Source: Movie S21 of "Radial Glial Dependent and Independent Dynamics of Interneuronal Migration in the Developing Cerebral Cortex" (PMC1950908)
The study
The authors live-image interneurons that originate in the ganglionic eminence as they move within the embryonic mouse cerebral wall, and examine their paths and their relation to radial glia.

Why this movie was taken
It is one of several recordings of interneuron movement in different layers of the cerebral wall; this one covers the ventricular zone. The tissue is a vibratome slice of embryonic day 16 cortex from Dlx5/6-cre-IRES-EGFP mice, in which only interneurons generated in the ganglionic eminence express EGFP (green). No red radial glial label is visible in the supplied frames. It is a single panel, filmed on a Zeiss inverted confocal microscope (PASCAL) with a live-cell chamber. Printed labels mark the ventricular zone (VZ, left) and the ventricle (bottom). The movie spans 5.0 h in 41 frames, about 7 to 8 min apart if evenly spaced; no clock or scale bar is visible. Which side is medial or lateral is not stated.

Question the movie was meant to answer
How do interneurons move within the ventricular zone, in which directions, and how do their shapes and processes behave over time?

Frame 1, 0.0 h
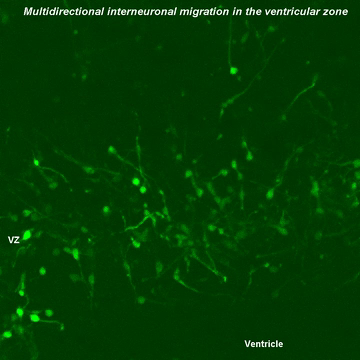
The EGFP-positive cells are GABAergic interneurons born in the ganglionic eminence that have already travelled into the E16 cortical wall. Around them, in the dark tissue, lie unlabelled radial glia, other progenitors and cortical-born neurons. In other work, such interneurons enter the cortex tangentially and some then dive toward the ventricle. Each typically explores with a branching leading process, then pulls its nucleus forward in jumps by nucleokinesis, powered by microtubule motors and actomyosin. The movie asks whether cells in the ventricular zone follow one axis, such as the radial glial fibres, or move in many directions.

At the start, the interneurons are crowded in the deep wall and sparser farther from the ventricle, and their processes share no common orientation. Near the ventricle, one bright cell extends a process roughly parallel to the ventricular surface, ending in a swelling that is probably a growth cone. Other cells are aligned radially or obliquely, and a forked process in the middle of the crowd suggests a cell sampling several routes. Several somata look round and bare; they may be pausing, or their processes may leave the optical section. This mixture fits multidirectional migration, but a single frame cannot separate leading from trailing processes or show which cells are moving.

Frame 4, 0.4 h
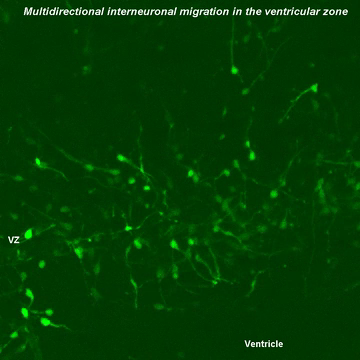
The interneurons are already moving in different directions, which answers the question a single frame left open. Far from the ventricle, one soma travels away from it along its long process, then stalls, the jump-and-pause pattern expected of nucleokinesis. A slender cell in the VZ goes the opposite way, its elongated body sliding toward the ventricle behind a lengthening process. Beside the ventricle, another soma moves parallel to the surface, so radial fibres alone are unlikely to set every path.

The forked process in the crowd is remodelled with no clear soma behind it. Its bright stretch shortens into a compact swelling at the fork, narrower than the somata around it, while a thin process begins to extend beyond the fork toward the VZ-label side. This is probably cytoplasm redistributing within a process, although a small cell body in transit is not excluded. Beside the VZ label, a process lengthens next to a bright soma that does not move. It may belong to that cell or merely pass it, so this is not yet evidence that one cell probes without advancing.

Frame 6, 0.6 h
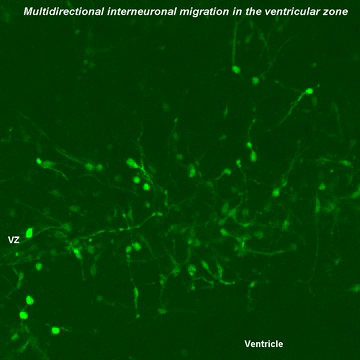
The interneurons keep moving in small jumps that are not synchronized between cells. Beside the ventricle, the tangentially moving soma stretches into its leading process, then rounds up farther along it while the process tip hardly advances. Its nucleus has probably been pulled into a process already laid down. Far from the ventricle, one soma jumps outward and then stalls, while a neighbour moves obliquely toward the ventricle along its own process. Another soma in the crowd waits, then jumps, so local cell state probably times each step.

The slender VZ cell shows how a route may be chosen: its body slides past a branch point toward the ventricle, leaving the side branch behind. The bright cell beside the VZ label holds still while the process next to it lengthens; that process appears to continue past the soma, so it may belong to a neighbour outside the section.

The swelling at the fork disperses with no soma emerging ahead, as the tangential process comes to run unbroken to the cluster beside the VZ label. The swelling was probably a transient dilation of that process, though a soma that left the section is possible.

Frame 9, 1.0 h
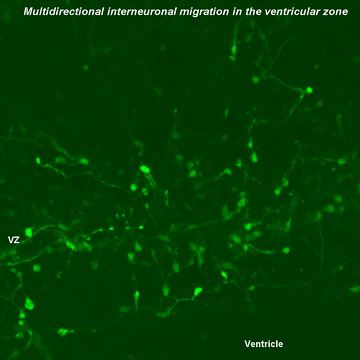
The interneurons now show the two parts of a migration cycle in detail. In the upper crowd, a bright soma begins with a swelling forming just ahead of it in its leading process; the soma stretches into the swelling and rounds up where it had been. In other work this swelling holds the centrosome, which helps pull the nucleus forward on microtubules [PMC7642122] while rear actomyosin contracts. Far from the ventricle, a soma that had been still since the start jumps outward by about three soma diameters along its long radial process, while its neighbour, which moved outward earlier, stays stalled. The slender VZ cell also pauses.

Leading processes also choose direction. One soma steps toward the ventricle while its process, first pointing there, bends and runs along the surface; its brightening probably reflects entry into the focal plane. On the opposite side of the crowd, another long process makes the same turn, so the ventricular border may redirect growth. A tangential process in the crowd instead shortens and becomes beaded, probably by retraction, though damage is possible.

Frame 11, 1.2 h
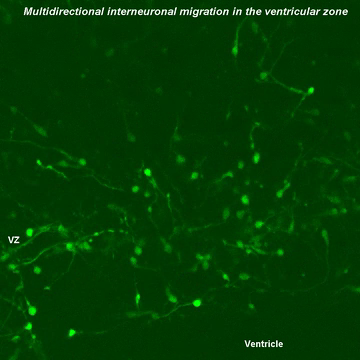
The interneurons show that a turned process can become the path the cell body follows. At the edge of the crowd, the soma behind a long curved process slides toward the ventricle along its radial stretch, identifying it as the leading process. The bright soma near the ventricle also descends and rounds up while its kinked process straightens, probably under tension, but it has yet to travel along the surface.

Other cells move differently at the same time. Beside the ventricle, the tangential soma occupies the place where its process was swollen, again consistent with swelling before nuclear translocation. In the crowd, neighbouring somata step in opposite tangential directions, one mostly in a late jump, and a new process extends from the cluster. In the outer part of the VZ-label side, a faint elongated cell moves obliquely away from the ventricle. Such opposing paths argue against one shared directional cue dominating. The beaded process shortens further, supporting retraction, while the bright cell beside the VZ label stays put.

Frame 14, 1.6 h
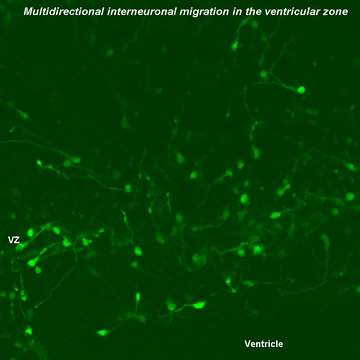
The interneurons complete several jumps of very different size, along both radial and tangential paths. Beside the ventricle, the soma deepest on the VZ-label side dims and stretches into its surface-parallel process, then reappears compact and bright farther along it. In the upper crowd, a bright soma elongates toward the ventricle, leaving thin beaded processes; a fainter rounded soma farther down that path is probably the same cell. Both sequences fit nuclear translocation, probably with rear actomyosin contraction, although movement through the focal plane may add to the dimming.

Far from the ventricle, one soma advances tangentially as its rear process disappears and a new forward branch lengthens, coupling tail withdrawal to exploration at the front. Below the VZ label, one soma moves away from the ventricle while its neighbour inches toward it. Nearby, a slender process grows steadily ventricle-ward with little somal movement, so growth can proceed between jumps. The beaded tangential process shortens further, strengthening the retraction reading.

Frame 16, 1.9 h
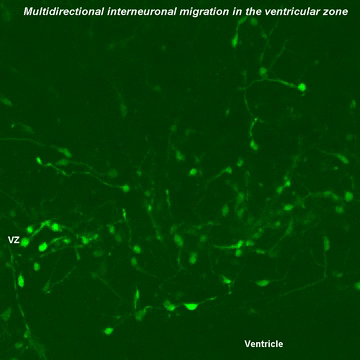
The interneurons now show that probing can be reversed as well as followed. Below the VZ label, the slender process that had been growing toward the ventricle withdraws along its own line, so growth there did not commit its cell to that route. Near its tip, a fainter soma also moves away from the ventricle, probably a separate cell.

Other interneurons convert processes into paths. The bright soma below the VZ label jumps along its process, then rounds up and nearly stalls; in the crowd, another waits and jumps late. Farther out, two somata travel obliquely away from the ventricle. Beside the VZ label, a soma that has come into view inches forward behind a thick, bent process. This is the process that runs past the long-stationary bright cell, so that cell was probably never its owner.

Along the ventricle, two somata move toward each other, so the surface supports opposite directions. The curved process extends farther beside it while its soma barely moves, consistent with surface-guided growth preceding translocation, though the guiding cue remains unknown.

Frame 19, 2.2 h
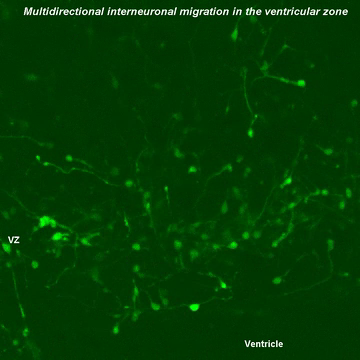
The interneuron that came into view beside the VZ label now commits its cell body to its bent process. Its soma first waits while the bend swells and brightens. It then covers most of the distance in the last two steps, ending against a neighbour's soma with only a faint trailing process. Swelling before somal movement again fits nucleokinesis, though the neighbour's overlap could add brightness. The round bright cell beside it, which has kept its place since the start, dims and disappears without travelling, probably by leaving the section. Just below, a soma stretches into its forked process and then rounds up near the fork, with both branches still extended.

Below the label, a bright soma and a fainter one move away from the ventricle. The faint one leaves the stationary tip of the slender process behind, confirming a separate cell; that process's withdrawal has stalled.

At the ventricle, the bright soma barely moves while its surface-parallel process lengthens. Its neighbour travels the opposite way, and a third soma moves tangentially away from the VZ-label side behind a process that slants off the surface. The soma of the curved process still barely moves.

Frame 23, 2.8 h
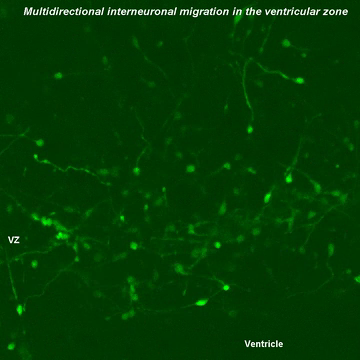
The interneurons redirect existing processes and draw their cell bodies along the new course. At the ventricle, the bright soma's surface-parallel process bends inward toward a small bright neighbour. The soma holds nearly still, then stretches toward it in the last step, so a path along the surface is reversible. Contact might guide this turn, but overlap within the section could look the same.

In the crowd, an oblique process thickens before a soma emerges within it, travels away from the ventricle and rounds up. A fainter soma probably drops ventricle-ward into a process branch point, again late. Farther out, one soma glides tangentially in several steps while a neighbour settles after moving oppositely.

Near the VZ label, the cluster extends two long processes. One is the slender process, which regrows toward the ventricle along the line it had withdrawn from, so a cell can probe the same route twice. Its tip comes to lie beside a bright soma that has appeared at the ventricular end of a separate, straight radial process. The long curved process still barely moves its soma.

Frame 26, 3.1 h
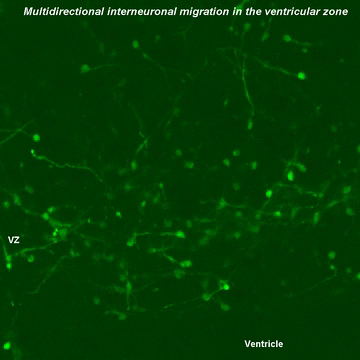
The interneuron below the VZ label now travels outward along its straight radial process. Its soma dims and stretches into that process, re-forms as a compact body well along it, then jumps again, stopping where another cell's process crosses. The slender process from the cluster reaches the site this soma vacates, then shortens once more, a second withdrawal along the same route and clear evidence of reversible probing.

The curved process beside the ventricle draws its soma onward again after a long pause: the soma drops toward the bend late in the interval, behind a small swelling. This supports process growth well before nucleokinesis.

Elsewhere, the paths still diverge. Far from the ventricle, one soma stretches, then advances tangentially behind a lengthening process. On the side opposite the VZ label, another moves obliquely outward along its process. The soma that turned inward from the surface rounds up after only a small step toward its neighbour, which now bears short processes, perhaps sampling new directions.

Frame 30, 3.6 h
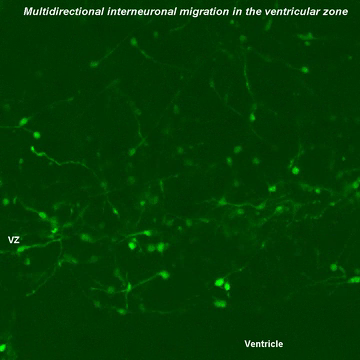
The interneurons complete several steps set up earlier, and one cell abandons its former route before moving. Near the ventricle, the cell that turned inward pulls back its surface-parallel process to a beaded tip, which then disappears. Only then does its soma advance in late jumps to its bright neighbour, while a process points obliquely away from the ventricle. Tail withdrawal probably helps free the cell body, though contact between the two remains unproven. The soma of the long curved process occupies the site of the earlier swelling, again fitting nucleokinesis.

Mid-crowd, one soma moves obliquely along its process over several frames, more toward the VZ-label side than outward, then rounds up at the branch point beside another soma. A nearby cell barely moves, then jumps tangentially toward the VZ-label side in the last step, by about four soma diameters, so tempo differs between neighbours. Far from the ventricle, one cell's tangential process fades, an oblique outward one appears, and its soma steps that way; it probably reoriented by swapping branches, unless the first left the section.

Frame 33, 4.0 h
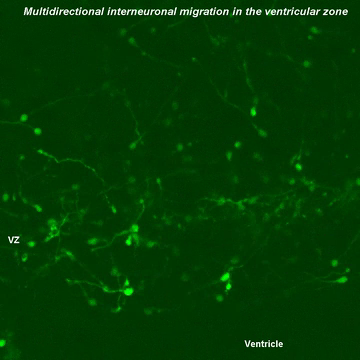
The interneurons again draw their somata along processes already in place, each at its own tempo. Near the ventricle on the VZ-label side, one soma hardly moves at first, stretches into its long process and makes a large jump, then rounds up where another process crosses; its front process still reaches well ahead. Mid-crowd, a neighbour moves the same way only in small steps while its leading process lengthens markedly, so process growth and nuclear translocation are not locked together.

Far from the ventricle, one soma travels obliquely outward in two jumps separated by a slower step, passing a nearly stationary cell. Of the touching pair, the larger soma shifts to its neighbour's outward side with its outward process still extended, but hovers there against it, so whether contact holds it remains open.

Beside the VZ label, a soma shifts toward the cluster and rounds up as the nearby branched process fades, probably by retraction, although loss from the optical section is possible.

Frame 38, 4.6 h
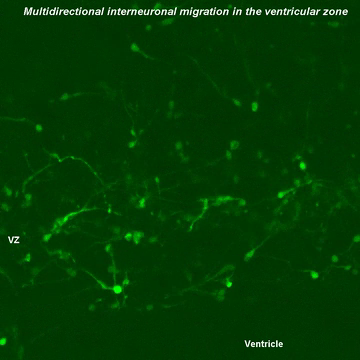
The interneurons finish several journeys along processes laid earlier, and contact fails to hold a cell. Near the ventricle, the larger soma of the touching pair hovers at first. It then steps off its neighbour and rounds up brightly, stretches into its outward process, and by the end is several soma diameters away while the neighbour has not moved, the sudden late release expected of nucleokinesis.

In the crowd, a clustered soma does the opposite in timing: it jumps outward early, elongating into its process, then settles and rounds up at the far end. Farther out, a second obliquely travelling soma, separate from the one that passed a cell earlier, squeezes past a nearly stationary soma and continues along its own process.

New routes are also being opened. A tangential process mid-crowd puts out a ventricle-ward branch within about one frame and keeps it, while the cluster beside the VZ label extends a thick process toward the crowd. Nearer the ventricle, a soma drifts tangentially, then probably turns down a radial process, although overlap with the bright neighbour makes its ownership uncertain.

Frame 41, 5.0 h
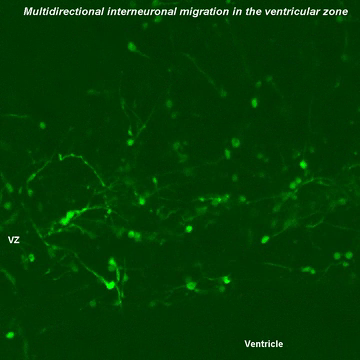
The interneurons end the movie turning recent probes into paths. Mid-crowd, a swelling gathers at the new ventricle-ward branch, slides down it and rounds up as a bright, compact soma near its former tip. That cell has turned from a tangential to a ventricle-ward course in well under an hour.

Near the ventricle, a swelling forms in the bright soma's oblique process while the soma stays round, and the soma occupies that site only in the last step, the order expected of nucleokinesis. Its departure settles the earlier ownership question: the radial process belongs to the soma above, which has moved down it, and continues past toward the ventricle.

Beside the VZ label, two somata follow the same thick tract into the crowd, the rear one closing up late; they may use each other as a substrate. Farther along, two somata jump outward in one step, while another moves along the ventricle. Directions remain mixed at 5 h, so each cell's own branch choice probably sets its route.

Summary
Dlx5/6 interneurons in the deep E16 wall migrate in a two-step cycle: a branching leading process explores, then the soma jumps into it and rests. From the start their processes share no axis, and by 0.4 h somata are moving outward, ventricle-ward and tangentially. At about 1.0 h swellings appear ahead of some somata, which later occupy those sites, as expected of nucleokinesis; its motors are known from other work, not seen here. Around 1.0 h some leading processes bend along the ventricular border. Below the VZ label one slender process grows by 1.6 h, withdraws by 1.9 h, regrows by 2.8 h and withdraws again by 3.1 h, while its neighbours jump along theirs. Between 2.8 and 3.6 h a surface-aligned cell turns inward, loses its old process and advances to a neighbour, leaving it behind by 4.6 h. By 5.0 h another cell has turned ventricle-ward through a new branch. Jumps remain unsynchronized and directions mixed, so each cell's state and branch choice probably set its route.

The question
The movie clearly answers how and in which directions the cells move: radially both ways, obliquely, and tangentially both ways, by intermittent somal jumps along remodelled processes, the larger ones covering about two to four soma diameters between frames. Opposing movements are visible by 0.4 h, around 1.2 h and at 1.9 h; turning is best seen from 2.8 to 3.6 h and from 4.6 to 5.0 h. Processes lengthen, branch, bend and withdraw, while somata stretch and round up. It answers only partly what guides them: radial glia are unlabelled, so fibre contact cannot be judged. Much of the slice also creeps outward by one to two soma diameters after about 2 h, so small, slow outward shifts late on are not evidence of migration. Cells leaving the optical section blur some identities, and without a scale bar speeds cannot be given.

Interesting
1. Leading processes turn along the ventricular border (1.0 h), and one later turns back inward (2.8 h). The apical surface may offer a reversible guidance cue or simply a barrier. In a companion recording, another interneuron descends to the surface, branches there and then moves tangentially. The turning is fairly certain, the cause unknown. Labelling apical endfeet and disrupting adhesion or candidate secreted cues would test this.

2. One curved process is laid down by 1.0 h. Its soma slides part way by 1.2 h, then only creeps until around 3.1 h, when it resumes behind a swelling, and it has still not turned along the surface at 3.6 h. Process growth and nucleokinesis may have separate triggers. Confidence is moderate to high for the pause, low for the mechanism. Imaging centrosome, nucleus and myosin together, with local myosin inhibition, could find the trigger.

3. Two somata follow one thick tract near the VZ label (5.0 h), whereas a cell that stays in apparent contact with another from 3.6 h leaves it between 4.4 and 4.6 h. Interneurons may sometimes use each other as a substrate without being held. Confidence is low, because overlap could mimic contact. Sparse two-colour labelling with three-dimensional imaging, then ablating the leading cell, would test it.

